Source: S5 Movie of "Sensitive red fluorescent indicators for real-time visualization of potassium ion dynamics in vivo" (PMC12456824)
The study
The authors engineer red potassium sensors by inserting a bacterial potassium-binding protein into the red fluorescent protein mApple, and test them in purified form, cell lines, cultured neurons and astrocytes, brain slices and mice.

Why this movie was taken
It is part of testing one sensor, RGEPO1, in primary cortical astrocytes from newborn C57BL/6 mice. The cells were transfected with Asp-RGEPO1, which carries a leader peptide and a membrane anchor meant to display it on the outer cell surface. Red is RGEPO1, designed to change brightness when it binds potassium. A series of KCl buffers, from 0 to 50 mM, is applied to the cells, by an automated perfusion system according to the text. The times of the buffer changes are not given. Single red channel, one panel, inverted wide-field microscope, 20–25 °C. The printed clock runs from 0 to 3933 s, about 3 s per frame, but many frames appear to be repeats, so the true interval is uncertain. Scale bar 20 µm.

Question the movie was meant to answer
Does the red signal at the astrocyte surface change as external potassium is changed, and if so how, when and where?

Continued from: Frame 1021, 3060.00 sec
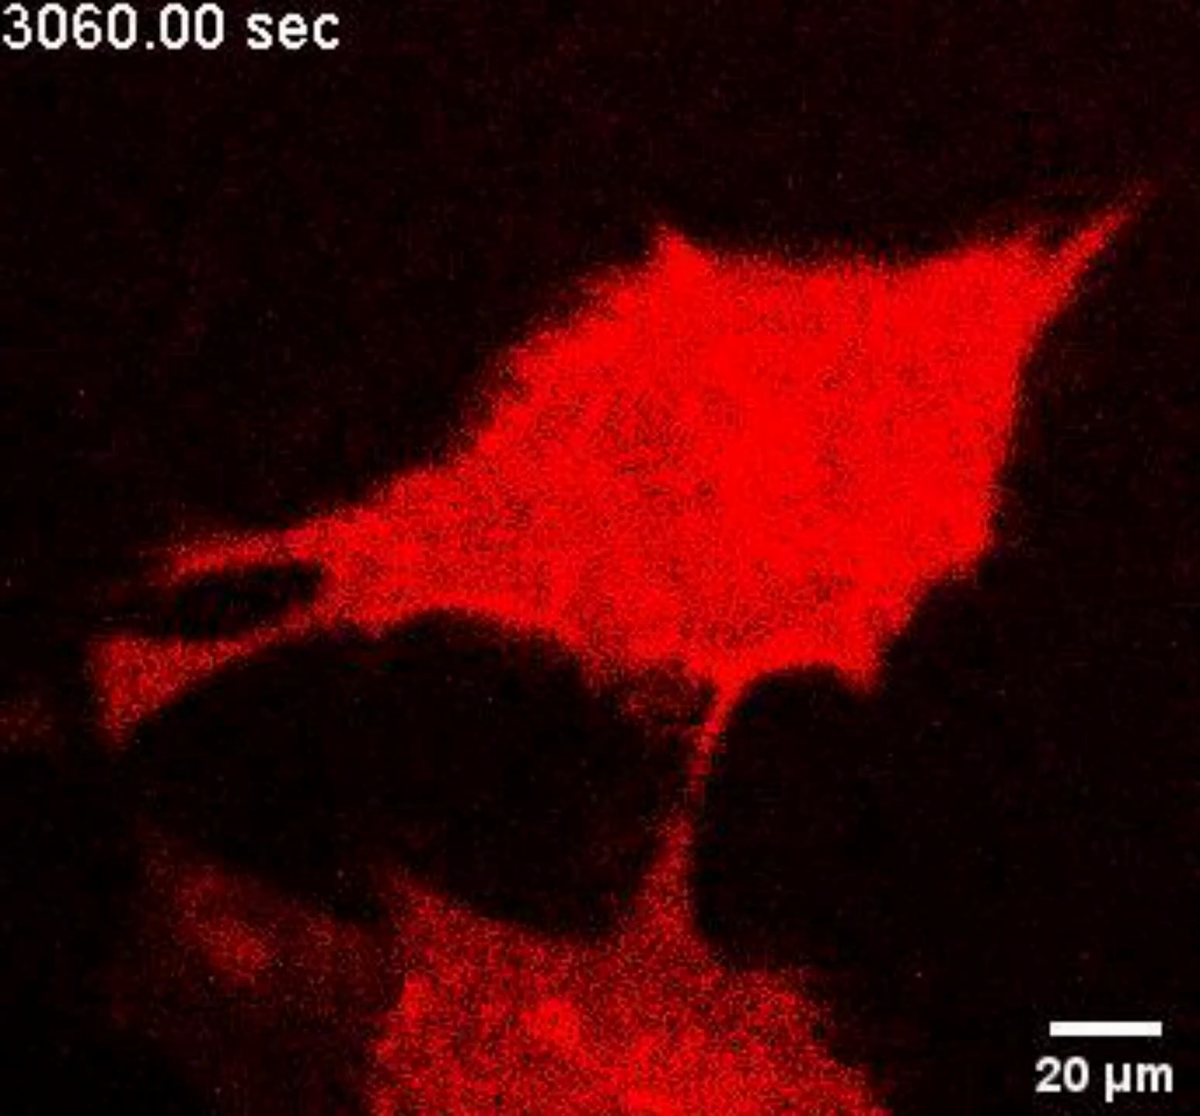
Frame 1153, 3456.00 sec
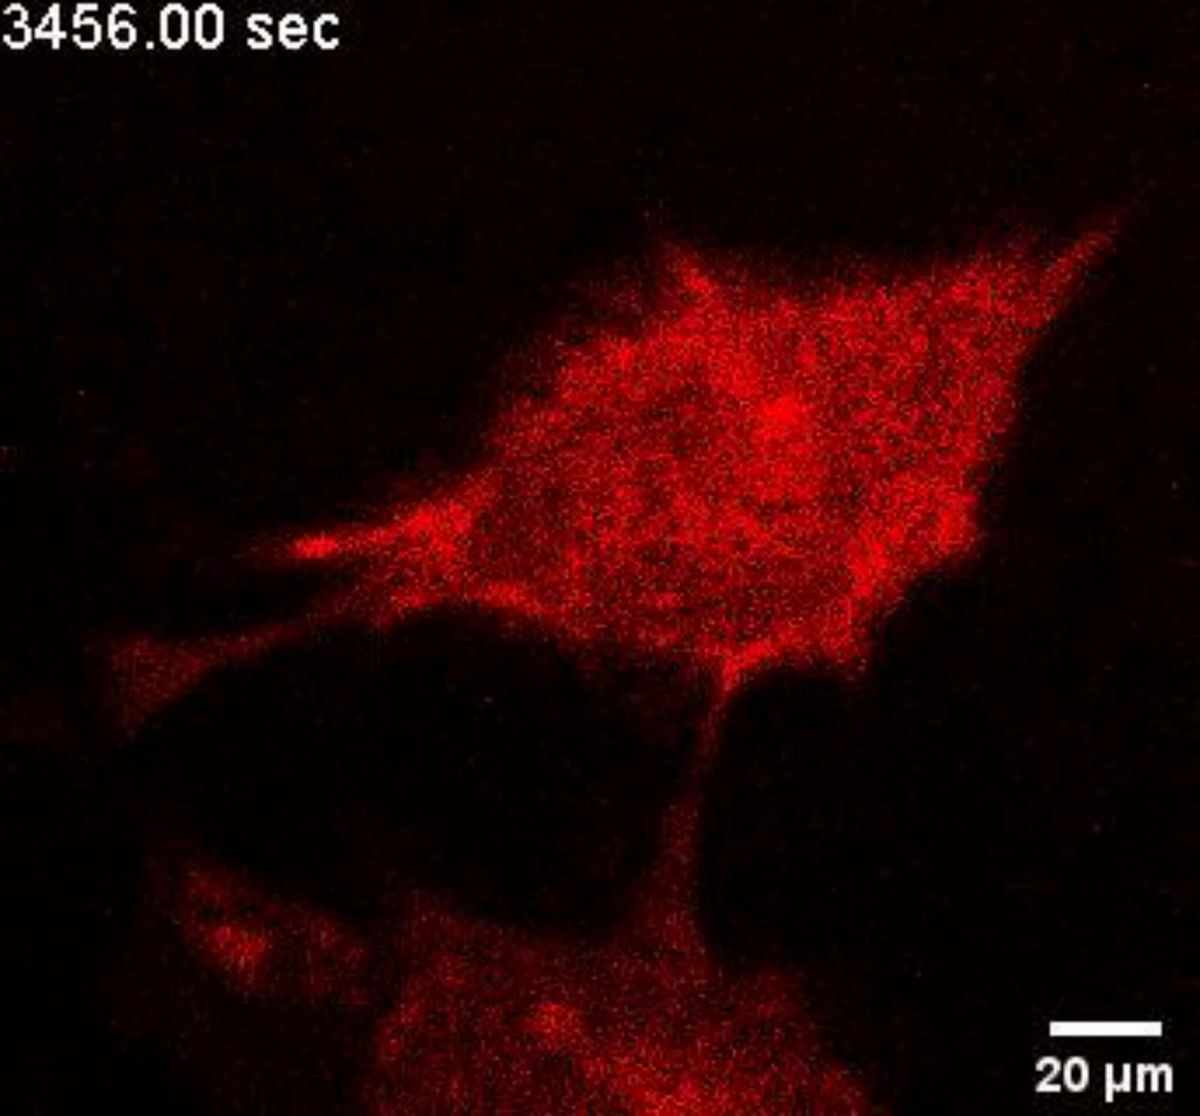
RGEPO1 first confirms the 50 mM step, then reports potassium leaving the astrocyte surface. The jump at 3060 s loses its flash by 3069 s, but the signal then holds to 3366 s, against a normal background, about 10% above the 20 mM plateau in the bright body and 20% above it in the left-hand cell body and neighbouring sheet; the sensor was therefore not fully saturated at 20 mM. From 3375 s it falls, slowly at first and steeply after 3420 s, to about half the plateau by 3456 s in the body, processes and sheet. The background does not fall with it, and bleaching should be more gradual, so unbinding during an unmarked washout fits better. The left-hand neighbour's bright patch barely dims, consistent with internal sensor shielded from the bath.

The astrocyte pulls in as well. Its upper left-hand branch shortens by about 20 µm, leaving a bright tip, starting while the signal is still high. The upper-left margin draws back with deep serrations, like retraction fibres, and the area of the bright cell sheet falls from about 8,100 to 6,800 µm². This is real retraction, perhaps from ionic, osmotic or light stress.

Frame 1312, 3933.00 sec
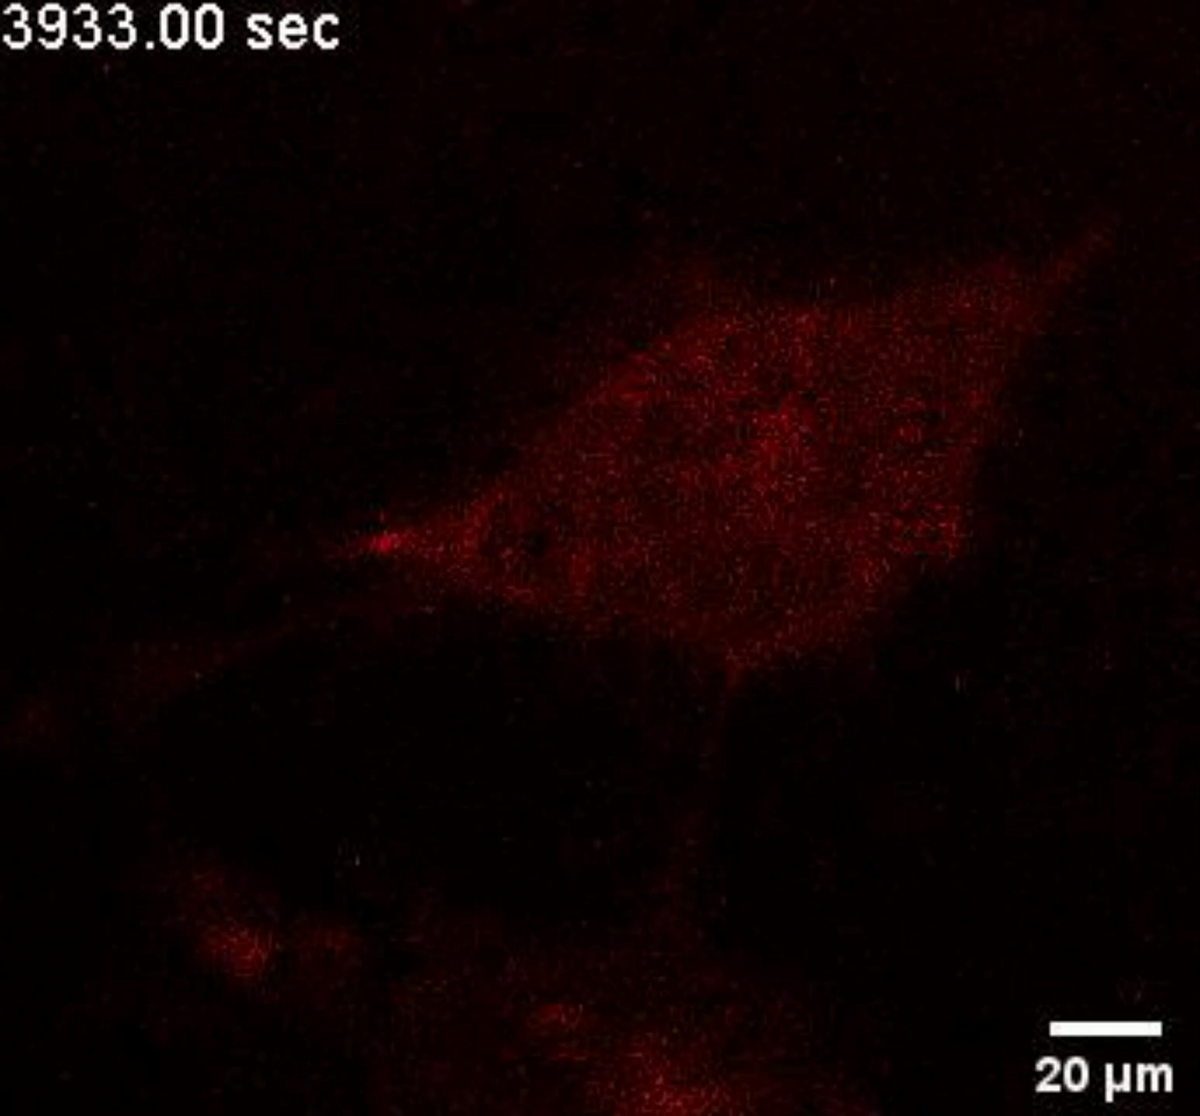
RGEPO1 reports that potassium has left the astrocyte surface, which supports the washout I suspected. Most of the remaining signal is lost by 3537 s across the cell body, processes and neighbouring sheet; a slower decline follows to about 3699 s, and the level is then low and flat to 3933 s. Bleaching should keep eroding the signal rather than drop and stop, so unbinding as the bath exchanges fits better, although no buffer switch is marked. The body ends about 1.6 times brighter than at the start. Much of this may be membrane crowded into a smaller cell, since the signal summed over the whole astrocyte is only 10 to 20% above its starting value; binding therefore looks largely reversible. The left-hand neighbour's bright patch dims less, consistent with some internal, shielded sensor.

The astrocyte completes its retraction: its bright sheet is now about 28% smaller than at the start, at similarly low brightness. The upper-left margin has pulled in by over 10 µm, leaving a faint fringe, and the left-hand branch's bright tip moves about 8 µm toward the body, mostly before 3780 s, then nearly stops. The thread to the neighbour persists faintly.

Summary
Astrocytes clear potassium released by active neurons. Here, a cultured astrocyte mainly serves as a scaffold for RGEPO1, whose potassium-binding domain brightens mApple when an ion binds. The sensor was faint across the body and processes at the start and flat to about 690 s. It then rose in steps, each settling on a plateau, after the marks for 0.5 mM KCl (603 s), 1.5 mM (1062 s), 8 mM (1737 s), 20 mM (2637 s) and 50 mM (2979 s). Two smaller rises, at about 1431–1485 s and 2313–2385 s, carry no mark and may be unlabelled buffers. The signal fell from 3375 s, was half gone by about 3456 s and was low and flat from about 3700 s, as expected if potassium left during an unmarked washout. One-frame jumps (180, 252, 783, 999, 3060 s) and brief dips were shared by the cell-free background and were not binding. The astrocyte showed no visible swelling; instead its margin and left-hand branch retracted, and its bright sheet lost about 28% of its area.

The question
Largely yes. RGEPO1 brightens as potassium is raised and dims late, so the response looks reversible. Above background, the body reaches about 2 times its starting level after 0.5 mM, 3 after 1.5 mM, nearly 7 after 8 mM, 8 after 20 mM and 9 after 50 mM, and ends at 1.6. The thinner left-hand cell body reaches about 14-fold, so the bright body is compressed at the top of the display range. The largest step is the one to 8 mM. The half-rise comes about 80 to 180 s after each mark, which probably reflects buffer delivery: in HEK cells in another movie of this study, surface RGEPO1 responds to 20 mM KCl within about 10 s. The response spans the astrocyte's body and processes and, by the same factor, the neighbouring sheet; compare 540, 945, 1350, 2205, 2889, 3240 and 3933 s. Affinity and kinetics cannot be read off, because the display scale is unknown, two rises are unmarked and the cell changes shape. Wide-field imaging cannot prove that the responding sensor is at the surface, and there is no potassium-insensitive control.

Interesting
1. The astrocyte retracts. Its upper left-hand branch thins from about 2480 s and its tip draws back about 30 µm, mostly between 3130 and 3560 s; the upper-left margin becomes serrated, then pulls in by over 10 µm. The start and end are similarly dim, so lost signal alone does not explain the 28% loss of area, though margins soften after 3400 s and focus may add a little. Astrocytes in slices swell in raised potassium [PMC3511399], so this is not simply that response. Potassium, osmotic change, long perfusion or light could drive it; constant-potassium and osmolarity-matched controls with a membrane dye would separate these.

2. The left-hand neighbour's bright patch loses about half its signal by 800 s, much of it just as the surface sensor first rises, then gains with the later steps and stands out again after washout. "Shielded internal sensor" is therefore incomplete: the patch probably mixes internal sensor with responsive surface membrane, and focus or changes in compartment pH may explain the early fall. Confidence is low. Z-stacks, organelle markers and a pH-matched, potassium-insensitive sensor would test this.

3. The process toward the neighbour changes early: its base narrows from about 15 to 6 µm between about 970 and 1510 s, before the 8 mM mark, leaving a strand and a patchy web, and on the neighbour's side a cone of membrane meets it. This is probably adhesion under tension, with moderate confidence about the remodelling. Actin imaging, cutting the thread, and dye transfer would test tension and coupling.

